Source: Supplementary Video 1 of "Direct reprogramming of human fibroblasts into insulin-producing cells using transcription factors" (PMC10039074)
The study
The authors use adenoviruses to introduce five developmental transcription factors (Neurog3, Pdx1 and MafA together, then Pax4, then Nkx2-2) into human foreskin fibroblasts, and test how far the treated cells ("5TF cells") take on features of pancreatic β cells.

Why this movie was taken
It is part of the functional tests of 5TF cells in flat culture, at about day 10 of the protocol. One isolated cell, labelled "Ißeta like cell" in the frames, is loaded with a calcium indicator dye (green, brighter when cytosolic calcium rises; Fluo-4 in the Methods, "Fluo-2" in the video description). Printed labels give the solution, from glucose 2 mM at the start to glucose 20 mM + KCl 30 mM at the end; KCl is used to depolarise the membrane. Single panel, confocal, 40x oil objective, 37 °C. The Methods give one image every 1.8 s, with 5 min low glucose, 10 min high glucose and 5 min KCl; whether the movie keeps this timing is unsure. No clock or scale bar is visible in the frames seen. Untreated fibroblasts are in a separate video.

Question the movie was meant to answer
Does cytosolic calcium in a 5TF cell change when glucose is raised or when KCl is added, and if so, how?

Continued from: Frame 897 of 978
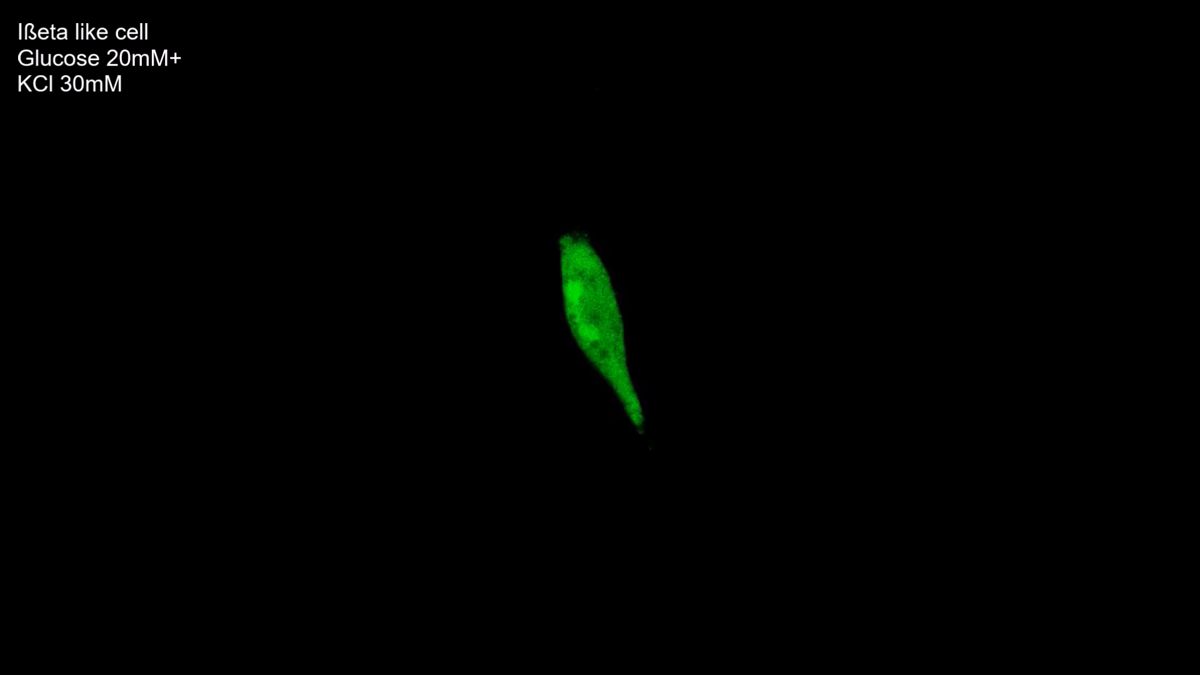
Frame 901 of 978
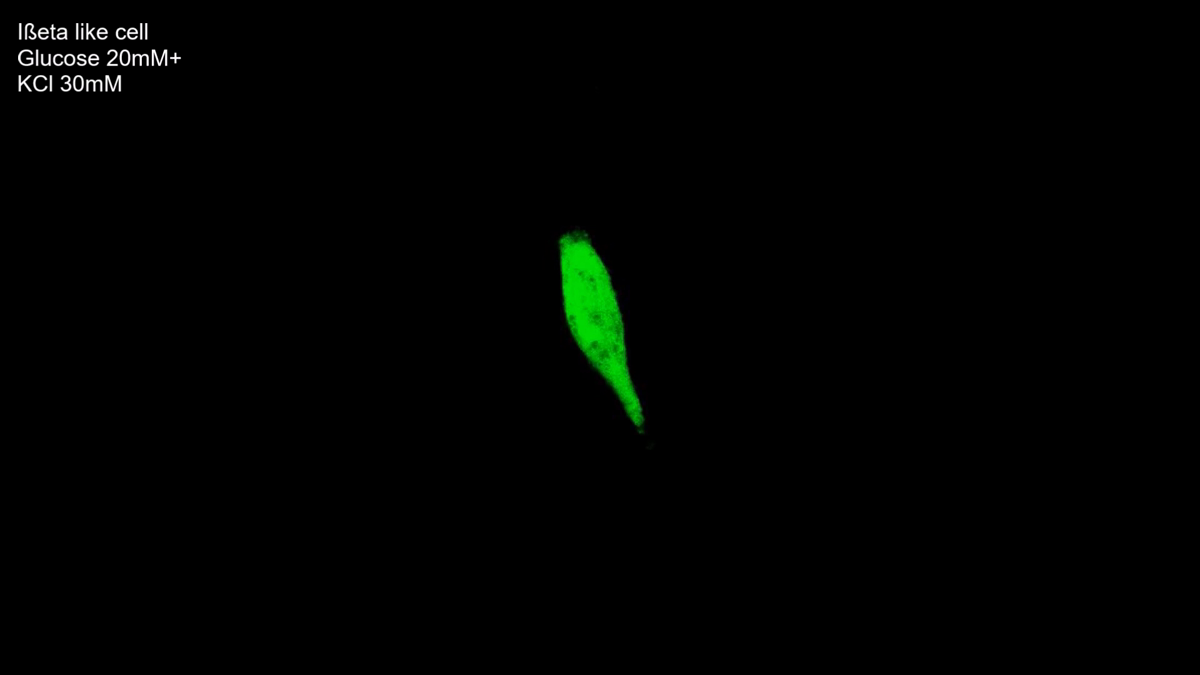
The cell builds another large calcium spike under the KCl label, and the blunt end and crescent flank now surge ahead. Both the blunt end and the process had already begun to rise by frame 897. By 899, about 2 s later at 1.2 s per frame, dye signal has climbed steeply in the blunt end and crescent, while the opposite flank and process rise more slowly. By 901 it is up across the whole cell, and the process is strong too. The outline and dark spots hold, so focus is an unlikely cause.

The blunt end is not the dye-rich crescent region, so its steep rise is hard to put down to rich dye alone. A local build-up at the ends followed by a rapid cell-wide rise is what regenerative store release would give, with calcium recruiting neighbouring IP3 receptors, but membrane entry showing first in thin regions could look similar. The third spike also started at the process and the blunt end before the middle, whereas the second led from the crescent, so the starting region varies.

This spike comes only about 22 frames after the rise at 877, yet is large, which weakens my idea that short intervals leave stores too empty for big releases.

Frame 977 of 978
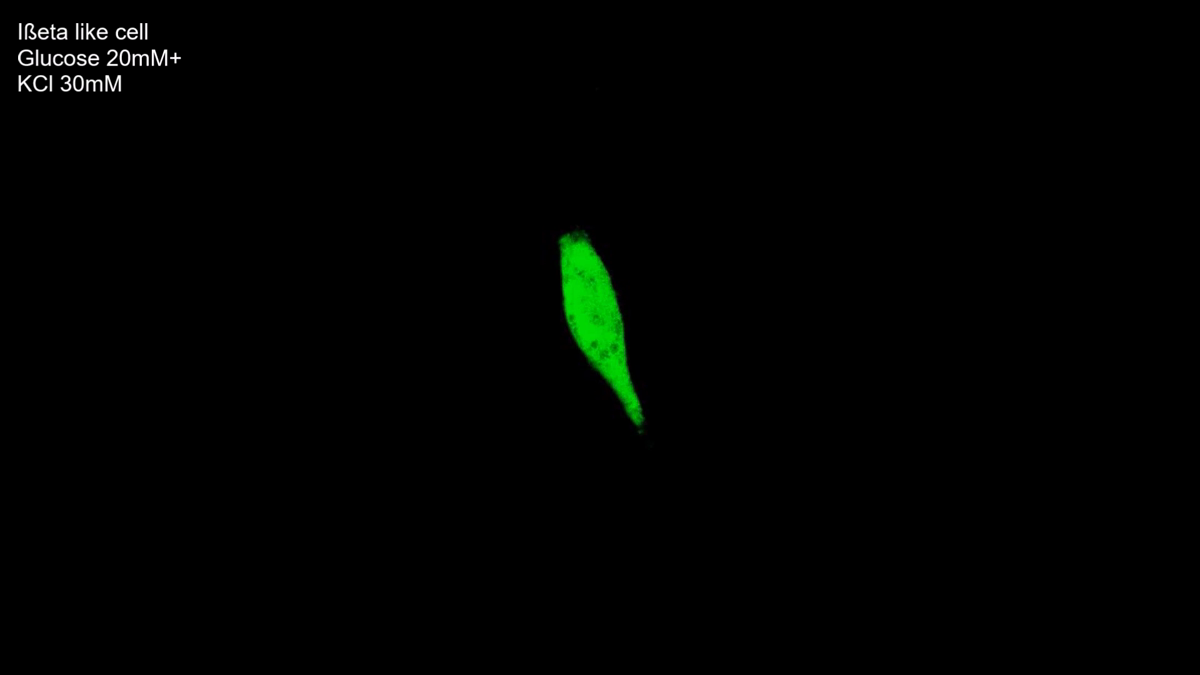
The cell now holds its calcium high for the rest of the KCl phase instead of clearing it within seconds. After a shallow dip near frame 905, dye signal fills nearly the whole cell and process at 911-926, eases by 937-943 and recovers by 967, still strong at 977. The whole-cell level never approaches its earlier lows in these frames, for about 90 s at 1.2 s per frame. Within that, regions diverge: the process falls to about half by 943-949 just as the blunt end brightens sharply, then recovers by 967. The outline narrows slightly during the dip, so focus may contribute.

This plateau may reflect continued entry through voltage-gated or store-operated channels, or pumps failing under stress. It does not exclude stores: stimulated HEK293 cells lacking the store-operated sensors STIM1 and 2 can pass from fast spikes to broad ones, and one showed a plateau with membrane fluxes blocked (PMC12341962). The opposite changes at the two ends suggest that release or entry is still controlled locally. The cell keeps its shape and dye, so it has not lysed.

Calcium thus rose modestly in high glucose and more strongly under KCl, but the KCl response was late and oscillatory, unlike a typical β cell's prompt rise. Calcium-free solution, an L-type blocker and store depletion would help separate the sources.

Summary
In a β cell, glucose metabolism raises ATP, closes KATP channels and depolarises the membrane, so voltage-gated channels admit calcium. KCl depolarises the membrane directly. This fibroblast-derived cell was mostly quiet in 2 mM glucose but not silent: it fired one transient at frames 47-55, from the base of the process toward the blunt end. The 20 mM label appeared near frame 241. Calcium then rose broadly three times: 275-313, 443-479, and a third that peaked at 577-601 on a raised level whose onset a focus shift obscures. Small local flashes occurred in both phases (159, 337, 345). The KCl label appeared near 640, but calcium stayed flat until 716. Larger spikes followed at 716-727, 771-799 and 815-837, then smaller rises near 857 and 877. A large rise at 897-901 led into calcium that stayed high to 977. Pumps probably cleared each spike. The companion fibroblast movie's clock runs at about 1.2 s per frame; at that rate the phases here last about 4.8, 8 and 6.8 min, near the planned 20 min in total, with lags of roughly 40 s for glucose and 90 s for KCl. This movie has no clock, so times remain provisional.

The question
Partly. Cytosolic calcium was more active after both labels: it rose and fell repeatedly in high glucose (305, 445-467 and 591) and rose higher under KCl (719, 775-787, 829, 911-977). The glucose lag and repeated rises could fit a β cell, but the transient in 2 mM glucose shows that this cell can fire without raised glucose. The KCl response was late, spiking, and sustained only at the end, unlike a β cell's. In the untreated fibroblast movie most cells show no comparable rises and no repeated spiking, though one fires a transient in 2 mM glucose and one small region brightens as the KCl label appears, and focus drifts there too. That favours a difference in the 5TF cell, but it is one isolated cell against a crowded field. The movie cannot show that glucose or KCl caused the rises, or whether calcium came through voltage-gated channels or from stores. It has no washout or blockers, and the display saturates at the peaks. It does not measure insulin release.

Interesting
First, the rises start in different regions: the process base in 2 mM glucose (47), the lower flank (275), the opposite flank (579), the crescent (771), and the two ends before the middle (815-821, 895-899). Some flashes stay local (337, 345). This could mean several release sites or patchy membrane channels. I am fairly sure that the starting region varies, less so of the cause. Faster ratiometric imaging, with IP3-receptor block or calcium-free solution, would test it.

Second, spiking gives way to sustained calcium late under KCl (911-977), while the two ends still change independently (943-949). Entry may have come to dominate, store release may have become broad, or extrusion may be failing. I am fairly sure of the change, unsure why. L-type and store-operated channel blockers, KCl washout and a viability dye would separate these.

Third, the bright puncta at frame 1 fade gradually and are mostly gone by 640-700, before the large spikes, so bright cytosol does not simply mask them. Dark, dye-excluding spots stand out later. The puncta may be organelles that lost or bleached their dye, and the spots vacuoles or lipid droplets. Focus drift could contribute. Lysosome and lipid stains before and after stimulation would help.

